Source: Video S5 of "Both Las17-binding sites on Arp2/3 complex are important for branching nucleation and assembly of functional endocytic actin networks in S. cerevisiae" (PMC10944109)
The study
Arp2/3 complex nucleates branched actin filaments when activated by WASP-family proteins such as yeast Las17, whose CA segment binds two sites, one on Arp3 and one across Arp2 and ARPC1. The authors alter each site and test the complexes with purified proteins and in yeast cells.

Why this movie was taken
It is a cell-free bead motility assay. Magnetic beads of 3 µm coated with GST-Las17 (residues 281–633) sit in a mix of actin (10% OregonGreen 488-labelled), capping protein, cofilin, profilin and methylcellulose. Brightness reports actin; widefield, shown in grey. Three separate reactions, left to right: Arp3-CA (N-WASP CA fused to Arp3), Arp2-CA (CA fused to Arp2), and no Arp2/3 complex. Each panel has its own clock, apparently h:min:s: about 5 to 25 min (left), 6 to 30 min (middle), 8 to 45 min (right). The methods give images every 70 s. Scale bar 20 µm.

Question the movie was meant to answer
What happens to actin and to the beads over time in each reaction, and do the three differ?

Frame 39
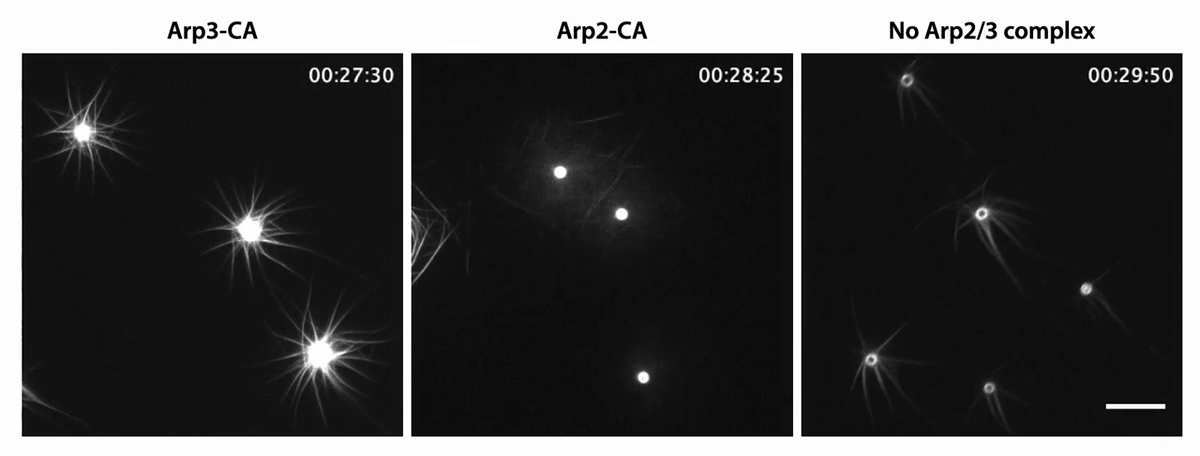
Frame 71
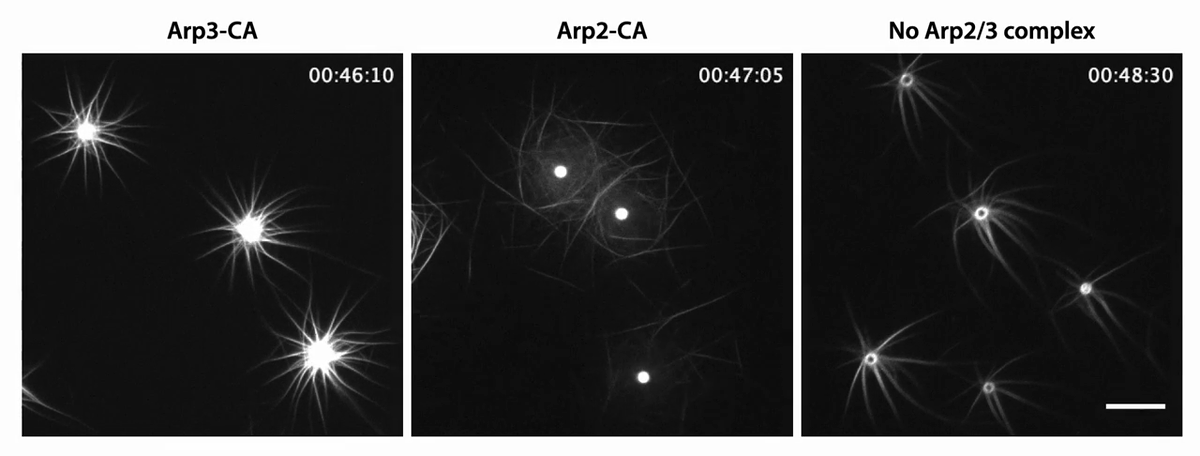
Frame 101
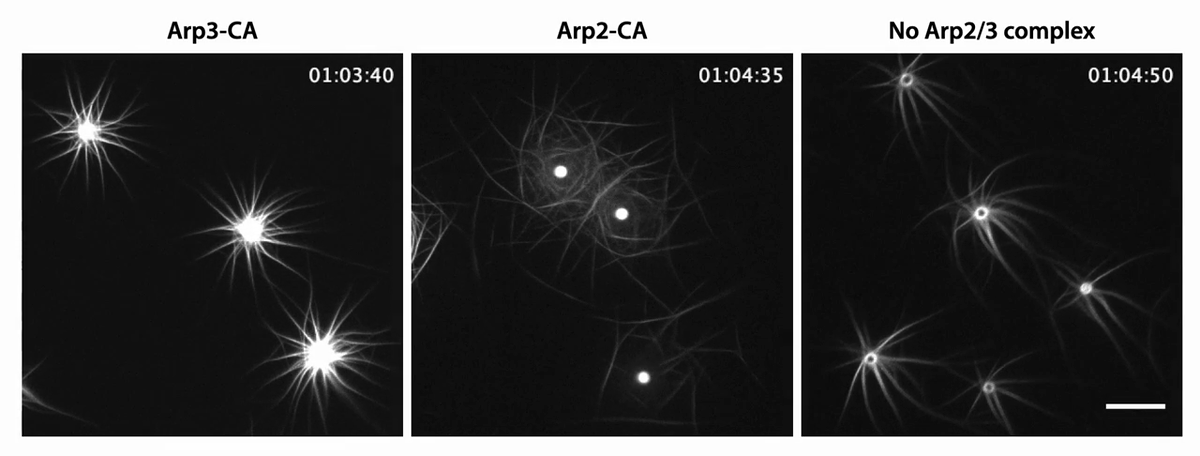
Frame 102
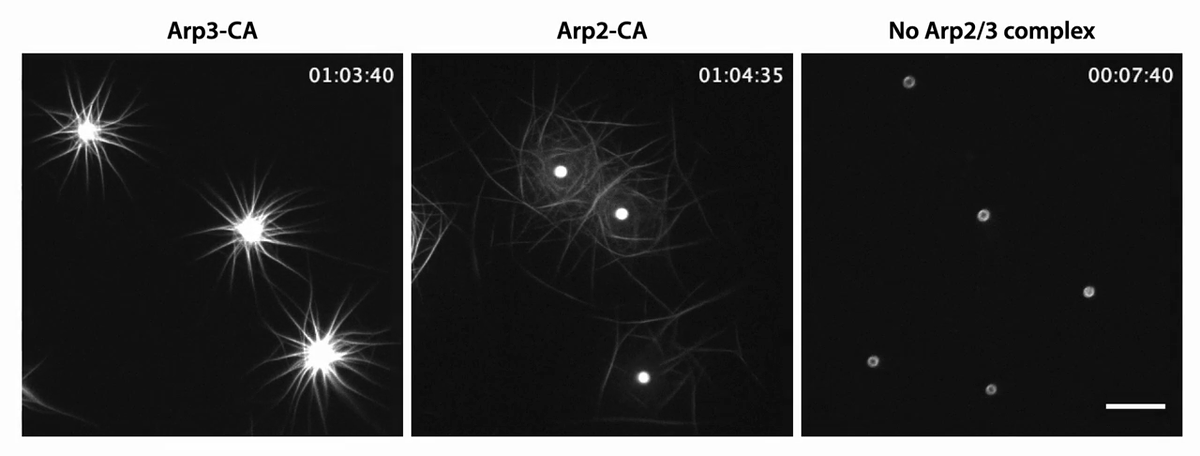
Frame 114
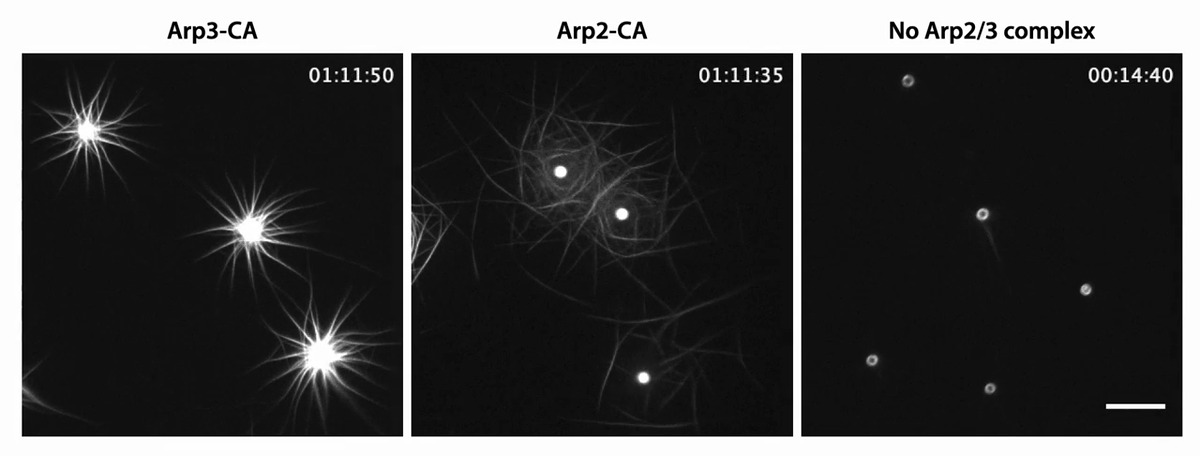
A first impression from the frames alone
Adding Arp2-CA removes the anchored strands that Las17 beads grow without any Arp2/3 complex. The frames show that every control bead carries strands rooted on a thin rim by about 28 min. Arp2-CA beads have bright coats but no rooted strands, and most of their bundles skirt the bead. If Arp2-CA were merely inactive, its beads should resemble the control, so it appears to change or override what Las17 does alone. Arp3-CA beads keep rooted spikes, so a dense coat alone does not block anchoring. Inference: Arp2-CA branches may detach because Las17 no longer holds them, Arp2-CA complexes may occupy or mask the Las17 segments that tether barbed ends, or Arp2-CA may divert monomer into unattached filaments.

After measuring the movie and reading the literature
Arp2-CA replaces bright bead-rooted strands with surrounding bundles
Beads coated with the yeast activator Las17 grow bright actin strands rooted on their surface when no Arp2/3 complex is present (5 of 5 beads), but with the Arp2-CA form they make a diffuse actin cloud and later bundles that mostly pass around the bead (3 of 3 beads); the source paper already shows and describes both.

Las17 is the yeast protein that switches on Arp2/3 complex to make branched actin. Without any Arp2/3, Las17-coated beads still grow a few long strands from their surface. The first reader saw that Arp2-CA, a complex with an activator segment fused to Arp2, abolishes these, and argued that an inert complex could not.

The tests that would establish a cause (titration, late addition, single-filament imaging) cannot be run here, and one test came out against an earlier reading of mine: the time of bundle onset by distance does not show bundles starting at the cloud's rim.

The contrast itself is real but narrower than stated. Close to the bead at frame 100, ridges point outward on 5 of 5 control beads (+0.52 to +0.68) and not on any of 3 Arp2-CA beads (-0.27 to -0.46); two trackable Arp3-CA beads score +0.30 and +0.51. Bright radial tracks number 5-9 per control bead and 1 on each Arp2-CA bead. At lower thresholds, however, Arp2-CA beads yield up to 7 tracks at frame 60, close to control, and pasted control strands are recovered well only at frame 100. So bright rooted strands are missing late on; faint ones within the cloud at frames 39-60 remain possible. Everything rests on one field and one focal plane per reaction, though Figure 7C repeats the contrast on 2 and 2 beads.

Arp2-CA beads gain a diffuse cloud before clear bundles, and controls do not, so Arp2-CA is probably not inert. The simplest reading, close to the authors', is a sparse branched network that later bundles where it lies and replaces surface-grown strands. Branching and displacement are inferred. Arp3-CA, which also has a cloud but keeps spikes, shows that a cloud is not enough. Loss of Las17's grip is not excluded, but Las17 retains Arp2-CA less well than Arp3-CA (30% versus 73%), which does not favour masking. Monomer diversion is also open: two of three Arp2-CA beads carry more actin than every control bead, and free monomer was not measured.

The paper reports the substance: Figure 7C shows the three reactions side by side, and the text describes disconnected bundles and haze with the fusions and bundles projecting from the bead without Arp2/3. Conversion of sparse branched asters into bundle networks is known with fascin (PMC2538570). What remains is the unspoken inference that Arp2-CA suppresses what Las17 does alone, which is worth a titration but modest in interest.

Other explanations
1. Specific release or masking of the Las17 segments that hold barbed ends, about 20%. For: bright rooted strands are missing on 3 of 3 beads, two of which have more local actin than all four controls. Against: in pull-downs Las17 dimer retains 30% of Arp2-CA but 73% of Arp3-CA at 0.6 uM, so Arp2-CA is the poorer masker; no strand is seen to detach at 70 s sampling. Not tested directly.
2. Monomer diversion, about 15%. For: two of three Arp2-CA beads carry more actin than every control. Against: Arp3-CA consumes more and keeps spikes. The third Arp2-CA bead, with more signal than one control bead that has strands, is only weak evidence because its count depends on threshold (0-3). Free monomer is unmeasured.
3. Focus, haze or display hides rooted strands, about 10%. Against: pasted strands are recovered at frame 100 and Fig. 7C repeats the contrast. For: poor recovery at frames 39-60, one focal plane.
4. Arp2-CA wholly inert: unlikely, since the early haze is absent from 5 of 5 control beads; the authors note this too.

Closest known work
PMC10944109 (source, opened): nearest; same reactions and both phenotypes reported. Left over: only the explicit suppression contrast and its numbers.
PMC2538570 (passages opened): with Arp2/3, VCA and fascin, diffuse branched asters turn into stars then bundle networks; lower Arp2/3 gives larger bundles. Same: sparse branched network to bundles. Differs: no bead activator, fascin not crowding, no CA fusion.
PMC3281059 (passages opened): WCA beads capture barbed ends without Arp2/3 and bundling sustains attachment. Differs: pre-formed filaments, comet tails.
PMC5753033 (passages opened): WAVE1 WH2 tethers free barbed ends; WAVE1 beads do not hold single growing filaments.
PMC3762362 (passages opened): WASP leaves Arp2/3 before branch growth; no CA fusions.
PMC5026357 (passages opened): Las17 polyproline region nucleates without Arp2/3 in bulk assays; the source finds no such activity for Las17(281-633) in PC buffer.
PMC6586355 (search abstract only): branched and linear networks on beads compete for shared components.

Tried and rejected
Discarded: ridge angles of a check (axis error); spokes and spike-in of a check (centring fails on saturated beads); inner-annulus angles of a check (bead glow). Third Arp3-CA bead excluded because it drifts and its centre was not tracked. WITHDRAWN: that bundles begin at the haze rim and fill inward, since onset by radius does not show it; that all Arp2-CA beads have local actin equal to or above controls (true of two of three). Spoke counts alone are threshold-dependent; flattened orientation is the firmer measure. Frames 102-114 unusable for the control.

